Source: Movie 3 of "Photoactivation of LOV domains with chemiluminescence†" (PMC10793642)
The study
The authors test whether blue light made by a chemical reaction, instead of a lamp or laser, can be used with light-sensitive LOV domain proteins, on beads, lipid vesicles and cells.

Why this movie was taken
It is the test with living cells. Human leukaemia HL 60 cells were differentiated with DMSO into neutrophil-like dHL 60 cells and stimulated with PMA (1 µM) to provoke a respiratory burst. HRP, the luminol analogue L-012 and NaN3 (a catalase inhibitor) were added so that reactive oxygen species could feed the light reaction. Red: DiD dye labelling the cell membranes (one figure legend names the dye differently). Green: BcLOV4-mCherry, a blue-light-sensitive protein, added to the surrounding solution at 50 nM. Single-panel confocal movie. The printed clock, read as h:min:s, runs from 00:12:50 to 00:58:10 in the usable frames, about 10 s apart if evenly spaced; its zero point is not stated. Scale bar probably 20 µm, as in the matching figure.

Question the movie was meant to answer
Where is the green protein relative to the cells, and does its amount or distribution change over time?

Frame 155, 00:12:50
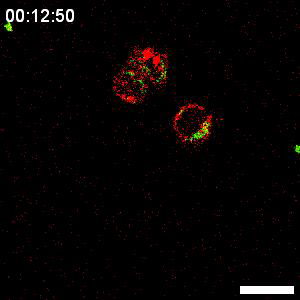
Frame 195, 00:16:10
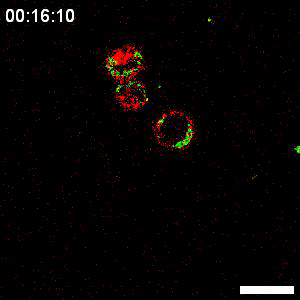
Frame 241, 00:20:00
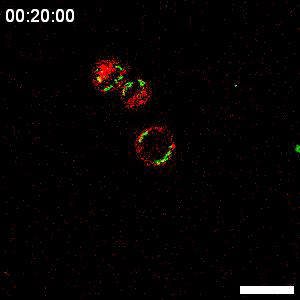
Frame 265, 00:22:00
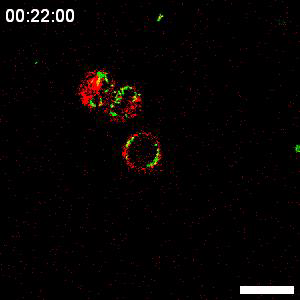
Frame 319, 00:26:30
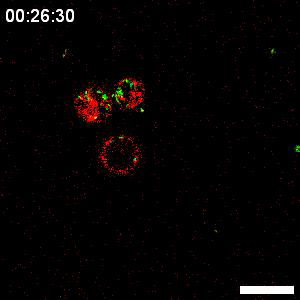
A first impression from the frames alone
The pair turns about its contact in one sense through more than half a circle, then stops. Frames: the DiD-dense cell starts above and to the right of its partner (00:12:50), is above it by about 00:15:20, upper left by 00:20:00, beside it by about 00:25, lower left by 00:28-00:32 and directly below by 00:38:20. By eye that is about 220 degrees in 25 min, always counterclockwise in the image, and the axis then changes little for 20 min. The notes treat each step as a separate swing. The single cell's main BcLOV4 region drifts the other way, from lower right to bottom to lower left, if the same patch returns after 00:26:30, so one shared flow vortex is a poor explanation. Known: some adherent cell doublets rotate persistently. Inference: the pair may drive its rotation actively through the contact, or one cell may pivot on a weak substrate attachment. Local shear or settling remains a simpler option, and the early projected overlap shows the pair also tips in depth.

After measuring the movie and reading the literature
A drifting cell pair swings around one cell
In the one pair filmed, two touching neutrophil-like cells turned about 210 degrees in 25 minutes, with one cell staying almost in place while the other swung around it in the general direction of drift, so the turn may be a weathervane-like swing on a snagged cell, though active motion was not ruled out.

No fixed pair, bead pair or adhesion image exists for this movie, and only one pair turns once. The motion can be described; its cause cannot be settled.

The turn is real. Two position fits put the axis from partner B to the DiD-dense cell A at about 57 degrees at 12:50 and 269 at 38:20, a counterclockwise turn of some 212 degrees in 25.5 min. The sense is the same in 22 of 25 one-minute blocks, against 5 of 12 before and 10 of 21 after. A's internal pattern turns by 192-219 degrees, so the cells did not swap.

Two details of the first reading change. First, the pivot is not the contact. Perpendicular to the axis A moves 49.5 um and B 0.8 um; stuck debris shows the stage is still. Second, the pair is not rigid: B's pattern turns 165-180 degrees during the swing and another 78-99 after the axis has stopped, so the contact slips or B rolls.

A simple cause is a snag. The three cells first drift down and left with no clear net turn. B then slows to 0.2-0.7 um/min while A keeps 1.4-2.4, near the separate cell C's 2.1-2.5. A shares C's tangential direction in 20 of 25 minutes and finishes downstream. A vane model driven by C follows the turn to 10 degrees and beats a constant rate to the end of the film, 16 against 26 degrees. Debris moves the same way on average, but barely beyond noise. The glass was coated with BSA, so weak attachment is plausible; that is inference.

Several results go against it. Within the turn, the minute-by-minute rate does not follow C at all (r = 0.00, n = 25); A travels 50.8 um where C travels 38.8; a constant rate fits the turn equally well; and the vane misses the final angle after C stops. I put the snagged swing at 0.60 and active motion about a held B at 0.30. Thermal rotation is too small (about 39 degrees expected). A shared shear field is unlikely, mainly because the pair pivots on B and C's bearing shifts the other way; C's own spin is poorly determined.

The paper uses this movie for protein recruitment; Fig. 6b shows the rearranged cells without comment, and Fig. S25 shows relocation in controls. The nearest paper opened reports crawling cancer-cell doublets that rotate repeatedly; zebrafish hair-cell pairs make one half-turn about their centre. What remains new is a single anecdote about one round pair.

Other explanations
1. Active swing: A crawls round B, or the contact drives motion with B attached. About 0.30. For: A outruns C; turn rate does not track C minute by minute; B's spin is partly separate from the axis; near-constant rate. Against: both cells stay round in projection; the pivot is B rather than the shared centre; A goes the way C goes in 20 of 25 blocks. C may itself crawl, so this does not separate the two.
2. Uniform shear or vortex turning a free pair. About 0.05. Against: pivot at B; bearing from pair to C goes from -42 to -90 deg, opposite sense. C's own spin is weak evidence: -18 to -99 deg depending on window, so the first reader's 'patch drifts the other way' is supported in sign only.
3. Thermal rotation. About 0.02. Calculated rms about 39 deg in 1530 s for a free doublet; observed 212.
4. Tracking or identity artefact. About 0.01. Trackers and A's texture agree.
5. Other, including rolling in depth. About 0.02 as the main cause; it does contribute (separation grows from about 28 to 38 px).

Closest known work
PMC8491951 (opened), nearest: crawling MDA-MB-231 doublets almost invariably rotate, e.g. about 7 turns in 900 min, with occasional reversals, and not as a rigid body. Same: a touching pair turning persistently, non-rigidly. Differs: crawling cells that repeatedly swap position; here round cells, one turn of 212 deg, pivot at one cell.
PMC10259515 (opened): zebrafish sibling hair cells rotate up to 180 deg about their geometric centre, then stop; it also reviews in vitro pair rotation. Same: one finite turn between quiet phases. Differs: inside an epithelium, centred on the pair.
PMC8230032 and PMC5349612 (search abstracts only): leukocyte tethers and passive rolling in flow; neither abstract describes a doublet swinging about one held cell.
Left as new: only an anecdote, a half-turn of one round dHL-60 pair about one cell. Searches found no direct match, but they were few and limited to open titles and abstracts.

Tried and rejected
Stage drift: rejected. Identity swap: rejected. Thermal rotation: rejected by estimate. Rigid-body turn: my first reading, withdrawn after B's texture kept turning in the plateau. C's spin of -117 deg: withdrawn as a number, window-dependent. First debris flow: stuck particles had not been excluded; redone in a check, still noisy. Correlation r = 0.75: not support within the turn (r near 0). Red-cap and green-patch angle markers: too noisy. Mean-flow vane: worse, 14.3 deg in the turn.

